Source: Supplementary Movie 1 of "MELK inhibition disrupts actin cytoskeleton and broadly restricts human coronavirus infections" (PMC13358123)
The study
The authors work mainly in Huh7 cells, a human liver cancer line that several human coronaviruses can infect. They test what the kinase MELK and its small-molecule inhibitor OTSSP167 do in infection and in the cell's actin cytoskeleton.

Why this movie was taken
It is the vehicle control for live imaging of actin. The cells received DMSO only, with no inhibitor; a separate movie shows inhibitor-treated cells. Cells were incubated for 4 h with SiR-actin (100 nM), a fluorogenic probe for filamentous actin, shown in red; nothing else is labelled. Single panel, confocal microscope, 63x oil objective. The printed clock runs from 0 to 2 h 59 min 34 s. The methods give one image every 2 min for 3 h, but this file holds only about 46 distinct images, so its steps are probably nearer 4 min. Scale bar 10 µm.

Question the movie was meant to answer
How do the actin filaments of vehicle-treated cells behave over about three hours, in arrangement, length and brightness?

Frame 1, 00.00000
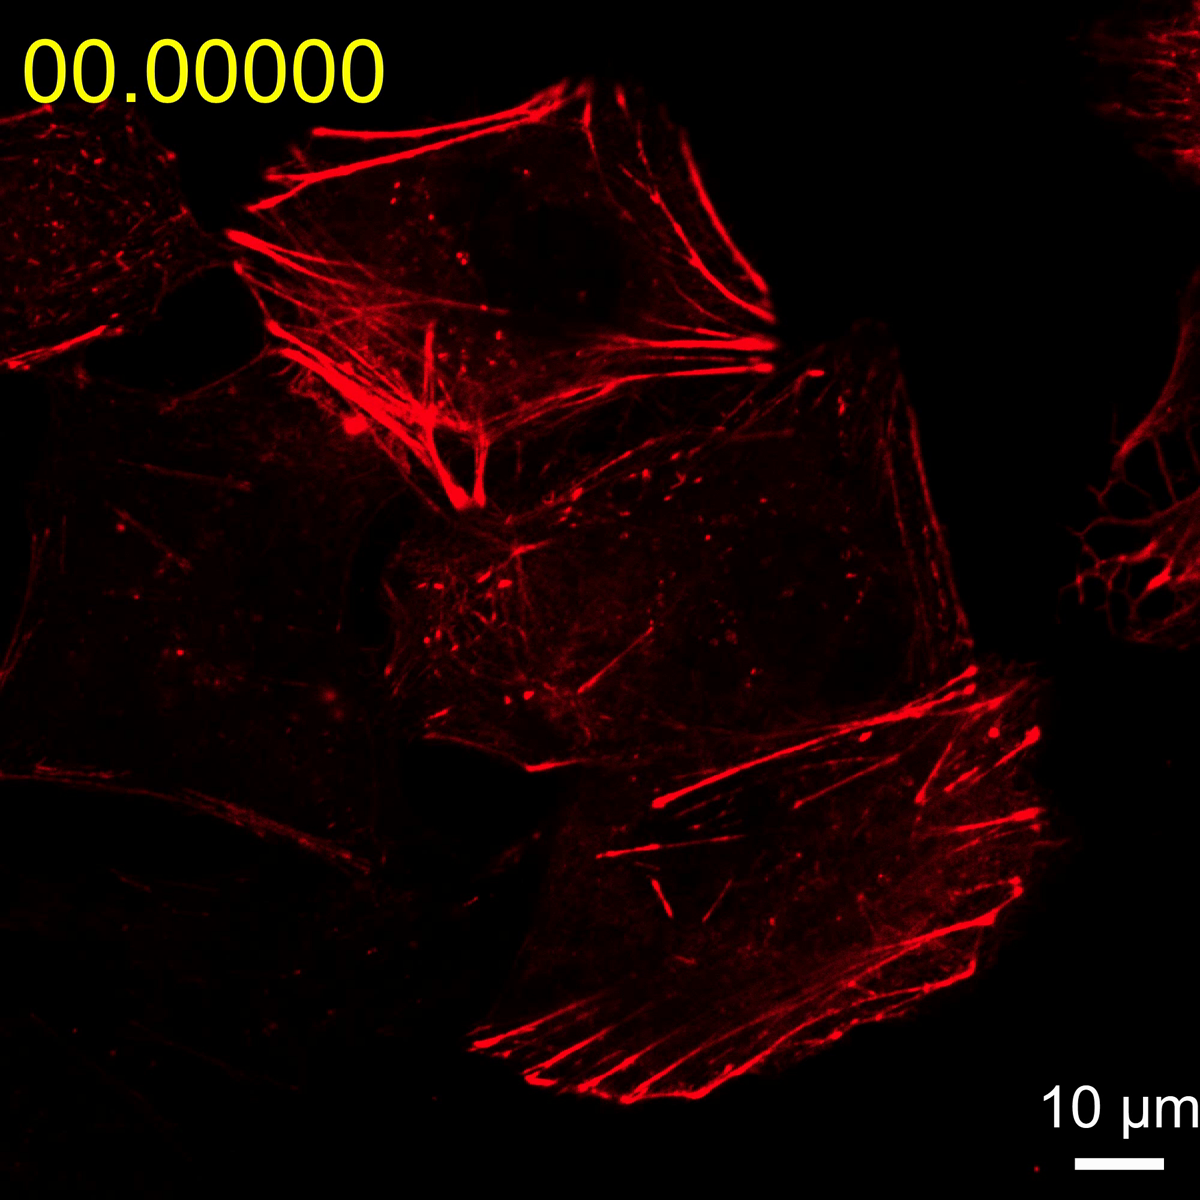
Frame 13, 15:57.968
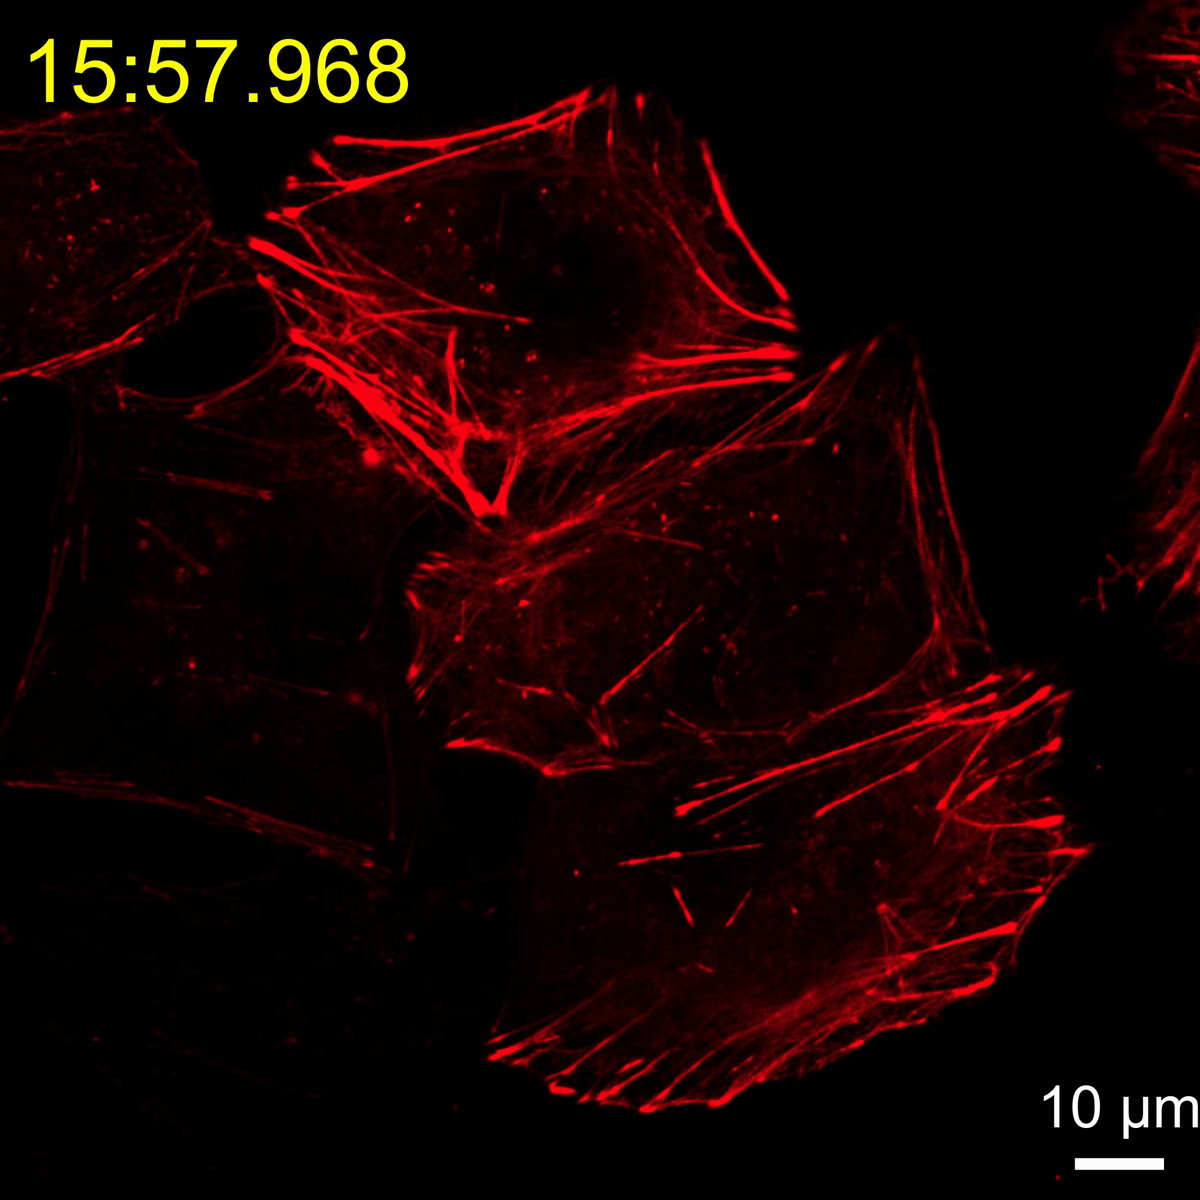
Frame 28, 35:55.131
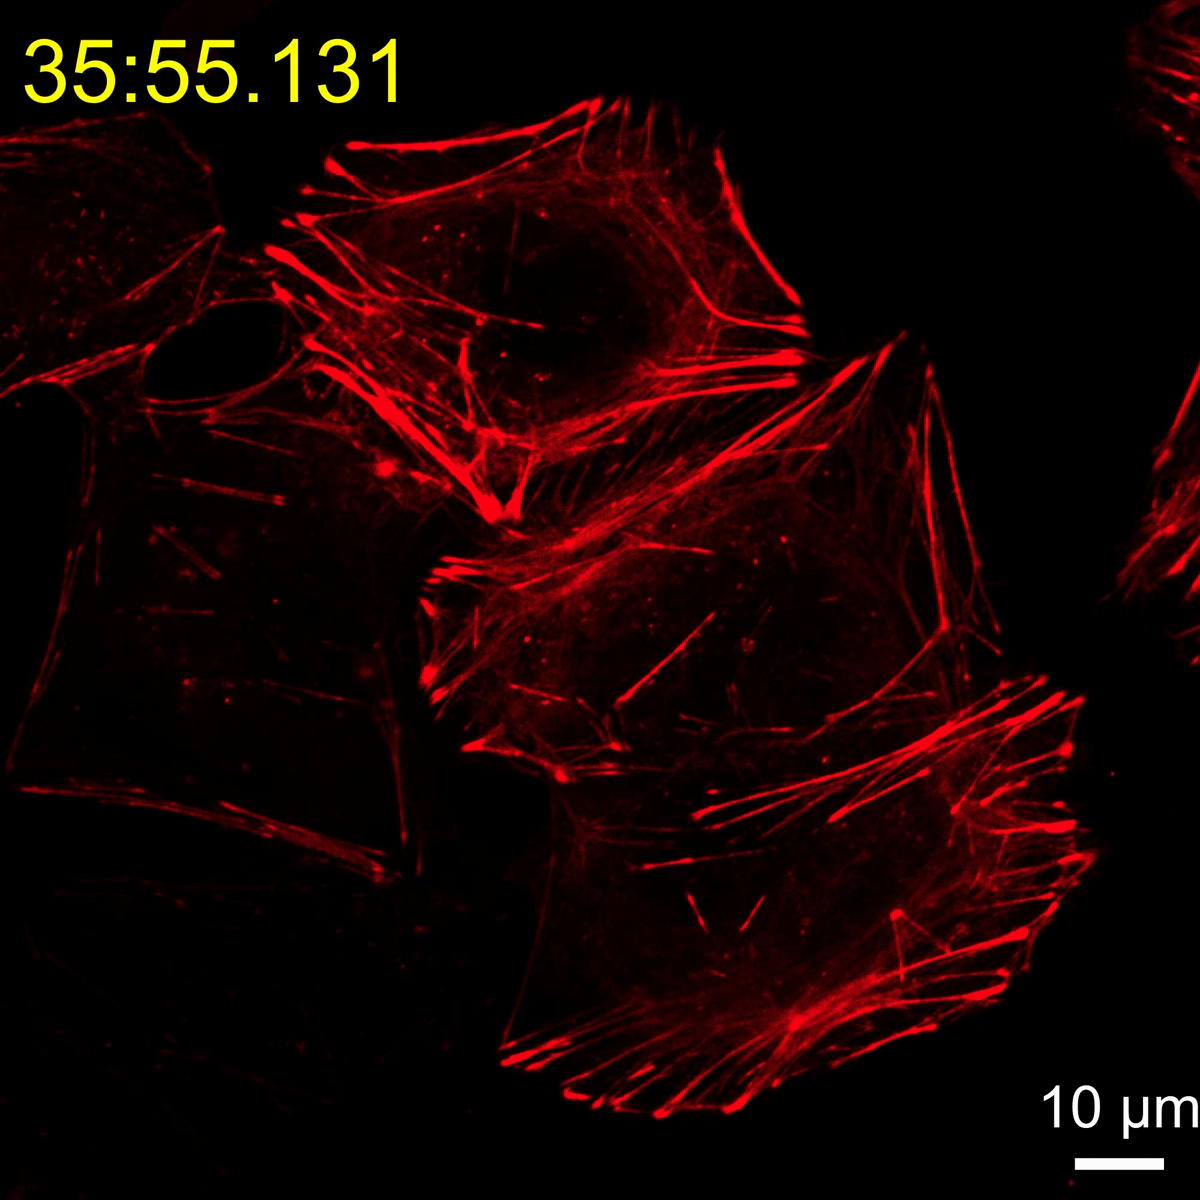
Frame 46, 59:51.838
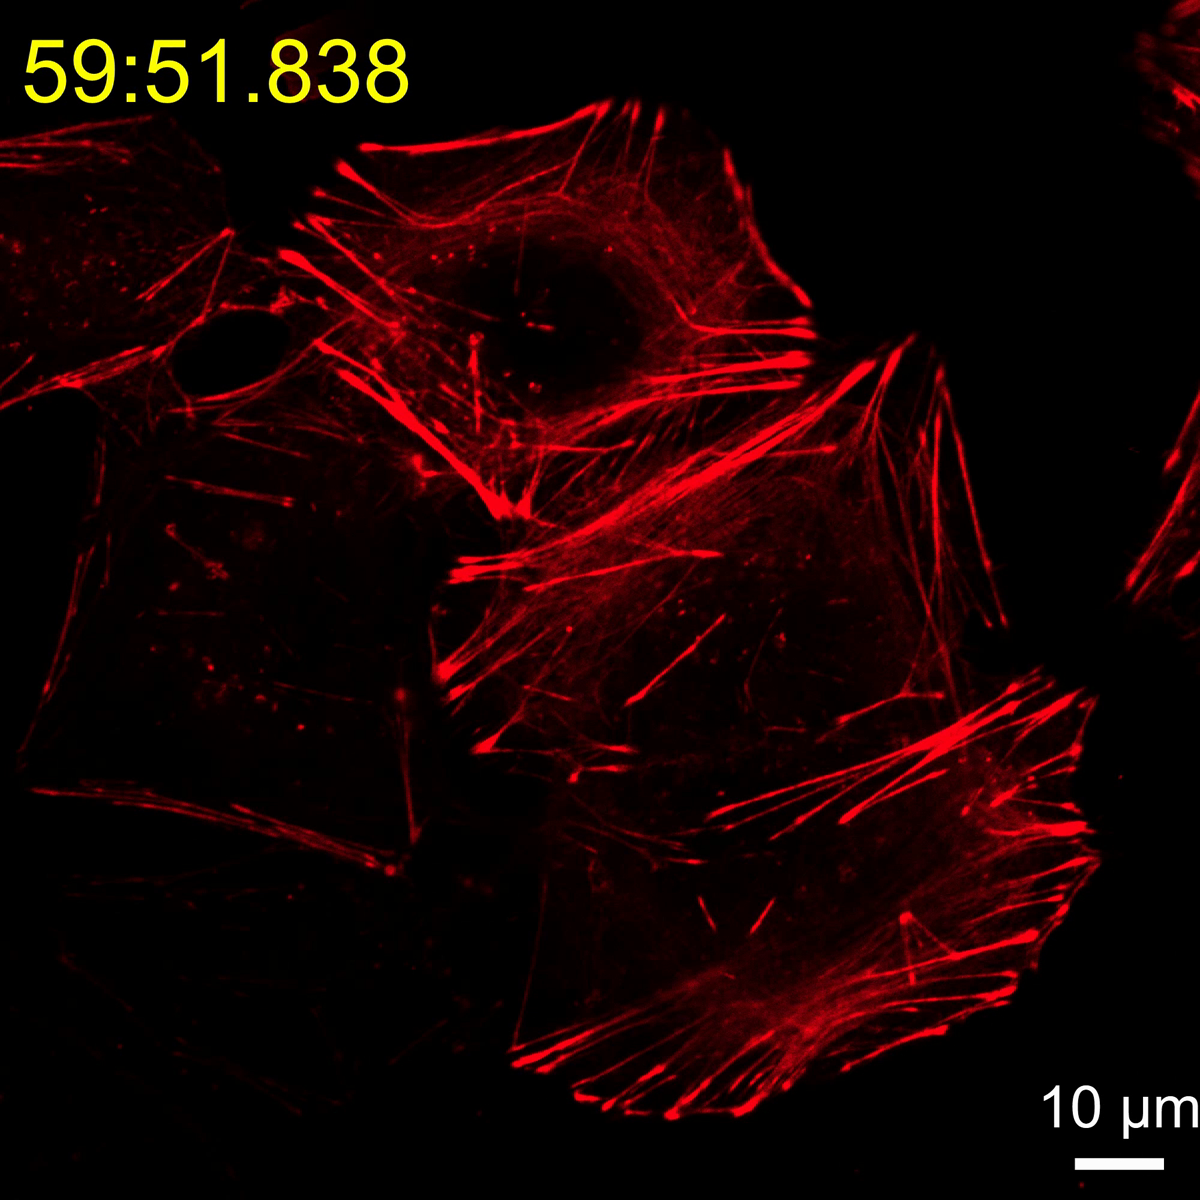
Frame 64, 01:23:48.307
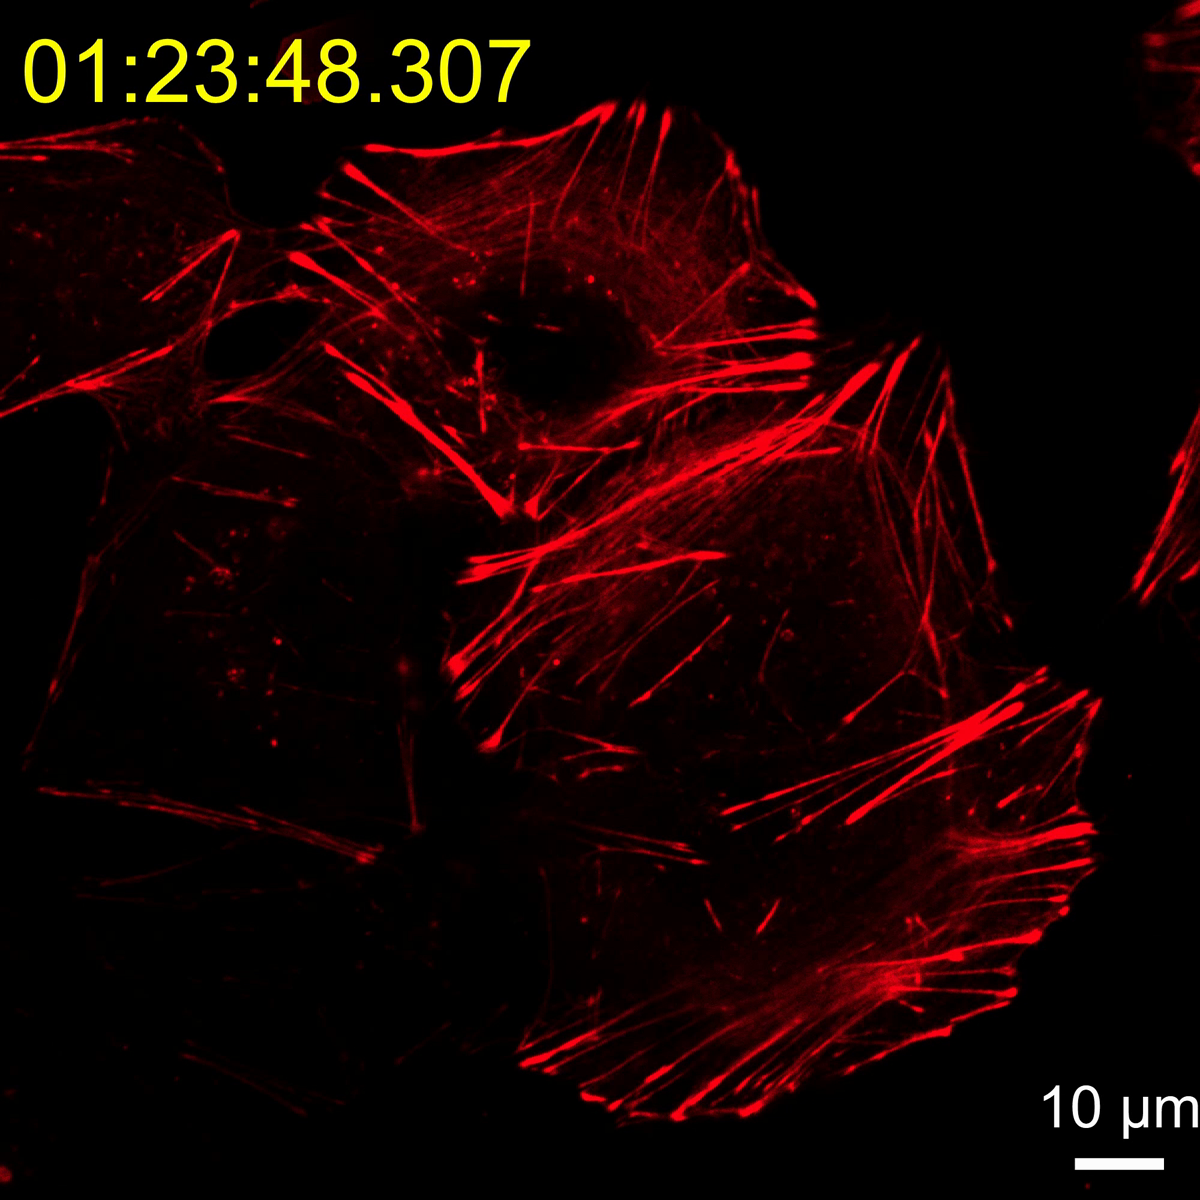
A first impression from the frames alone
The probable nucleus moves about 10 µm toward the cell-cell contact while basal actin rods stay in place. The notes treat the dark region as a fixed landmark, but it moves. At the start it lies in the upper right of the cell. By about 1 h 48 min it lies clearly lower, nearer the border with the middle cell, and then nearly stops. By eye against the scale bar the shift is about 10 µm, well beyond the few µm of field drift. A thin vertical rod and small horizontal fragments act as internal references. They keep nearly the same position while the dark region slides past: the vertical rod goes from inside the region to just above it, and the fragments go from its centre to its upper edge. During the same period the free side opposite the contact gains inward fibres and arcs. In other cells, rearward actin flow or cadherin contact can position the nucleus off-centre, away from a free edge. One inference is that this cell polarises away from its neighbours, with the nucleus moving before the arc system is fully organised.

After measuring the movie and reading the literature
Probable nucleus slides toward a neighbouring cell
In the one untreated liver cancer cell that could be measured, the dark zone that is probably the nucleus slid about 9-11 µm from the cell's free edge toward its neighbours and then stopped, while nearby actin fibres flowed the same way, usually faster, and kept flowing.

The uppermost DMSO-treated cell has a broad free side and, opposite it, contact with neighbours. An oval, actin-poor zone with a rim of granules, probably the nucleus, begins near the free side and ends near the contact. It is the only measurable zone in this field, so the count is 1 of 1 cell. No nuclear dye, perturbation or second untreated cell was available; cause is untested.

The movement is real. After drift correction the free-side edge moved 12.5 µm, the contact-side edge 8.9 µm and the midpoint 10.7 µm. Planted shifts show overestimates of 20% and 5% at the two edges, so 9-11 µm is fair. The zone also shortened by a quarter, but shape change alone fails: the old site filled with actin signal while bright cytoplasm on the contact side became black. A horizontal rod stayed within 0.4 µm for 130 min, though faint after 96, and the vertical rod's end kept its height from 44 to 116 min. Two adhesion tips agree with the drift estimate; two left-hand features slid sideways and do not. Sharpness was without trend at two of three sites and varied twofold at the third.

Inward actin flow accompanies the movement, but does not set its speed in any simple way. Flow ahead of the zone was 0.11, 0.20, 0.23 and 0.11 µm/min over four successive periods from 15 min; the midpoint moved at 0.09, 0.11, 0.09 and -0.01. Flow was faster in 4 of 4 periods. Only the free-side edge came near it, in 2 of 4, and the arcs partly define that edge. Around 135 min the zone stopped beside a nearly stationary contact-side fibre while flow went on. Slipping transport with a barrier fits; so do motors or relaxation of the contact-side bundle. Whether the nucleus moved before the arcs is unresolved, because flow was not measured in the first 15 min.

Rearward nuclear transport by actin flow is known in wound-edge fibroblasts, through dorsal cables and LINC complexes. A contact cue cannot be separated from a free-edge cue here. In the inhibitor movie 0 of 2 zones shifted comparably, but drug and actin collapse confound this.

The paper does not report it: text, Fig. 4d-e and traced movie concern filament length and intensity; keyword searches of the review file and supplement found nothing on nuclear position. Supplementary Fig. 7 was not viewed. This is probably an ordinary case of a known behaviour, in a cell line where my searches found no report. The point worth testing is why the nucleus stops while flow persists.

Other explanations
1. The nucleus is moved mainly by something other than the visible arcs: microtubule motors, relaxation or loss of the contact-side bundle, cell shape change (about 27%). For: midpoint speed stays at 0.09-0.11 µm/min from 15 to 135 min while flow doubles; the contact-side bundle shifts away at about 110-140 min and many left-side fibres vanish. Against: arc flow runs in the same direction throughout the shift. Not excluded.
2. The actin-poor zone only changes shape or is masked by arcs (about 10%). For: it shortens by a quarter, and its free-side edge moves more than its contact-side edge. Against: the contact-side edge advances 8.9 µm into cytoplasm that was bright and becomes black.
3. Stage or focus drift (under 3%). For: sharpness varies twofold at one of three sites, and the first frames may differ slightly in focus. Against: rods stay put after correction, and the shift continues after drift has slowed.
4. Cadherin contact places the nucleus: cannot tell, because free side and contact lie opposite each other.
5. Response to medium, probe or light: cannot tell, no unlabelled control.

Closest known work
PMC8043254 (opened by keyword), the nearest: in wound-edge fibroblasts the nucleus moves away from the leading edge, driven by retrograde flow of dorsal actin cables attached through LINC complexes on TAN lines. Same: direction and company of inward flow. Differs: fibroblasts at a wound edge, perturbations, cables over the nucleus. Left as new: one Huh7 cell without an applied wound, and flow that continues after the nucleus stops.
PMC13282567 (opened by keyword): restates LPA-triggered, actin- and myosin II-dependent rearward nuclear movement through nesprin-2G and SUN2, in fibroblasts.
PMC3938394 (Luxton 2010): tried, not in the open collection; known only through its citation in PMC13282567.
Dupin and colleagues on cadherins and off-centre nuclei: recalled from memory, not found or read.
Two searches naming Huh7, hepatoma or hepatocytes gave no such report; ten title-and-abstract searches in all cannot exclude one.

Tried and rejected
First contour fit jumped to the dark core in frames 64-97; areas discarded. Ellipse radii hit the search limit and the fit failed at frame 109; rough position only. Patch tracking of the vertical rod slid along its length, by 130 px; replaced by its endpoint. The leftmost edge strip locked onto the horizontal rod and was left out of the medians. Dark zones in the middle and lower cells: none clear enough. My earlier statements that speeds match phase by phase, and that nuclear motion and flow start together, were withdrawn: the numbers in a check do not support them.

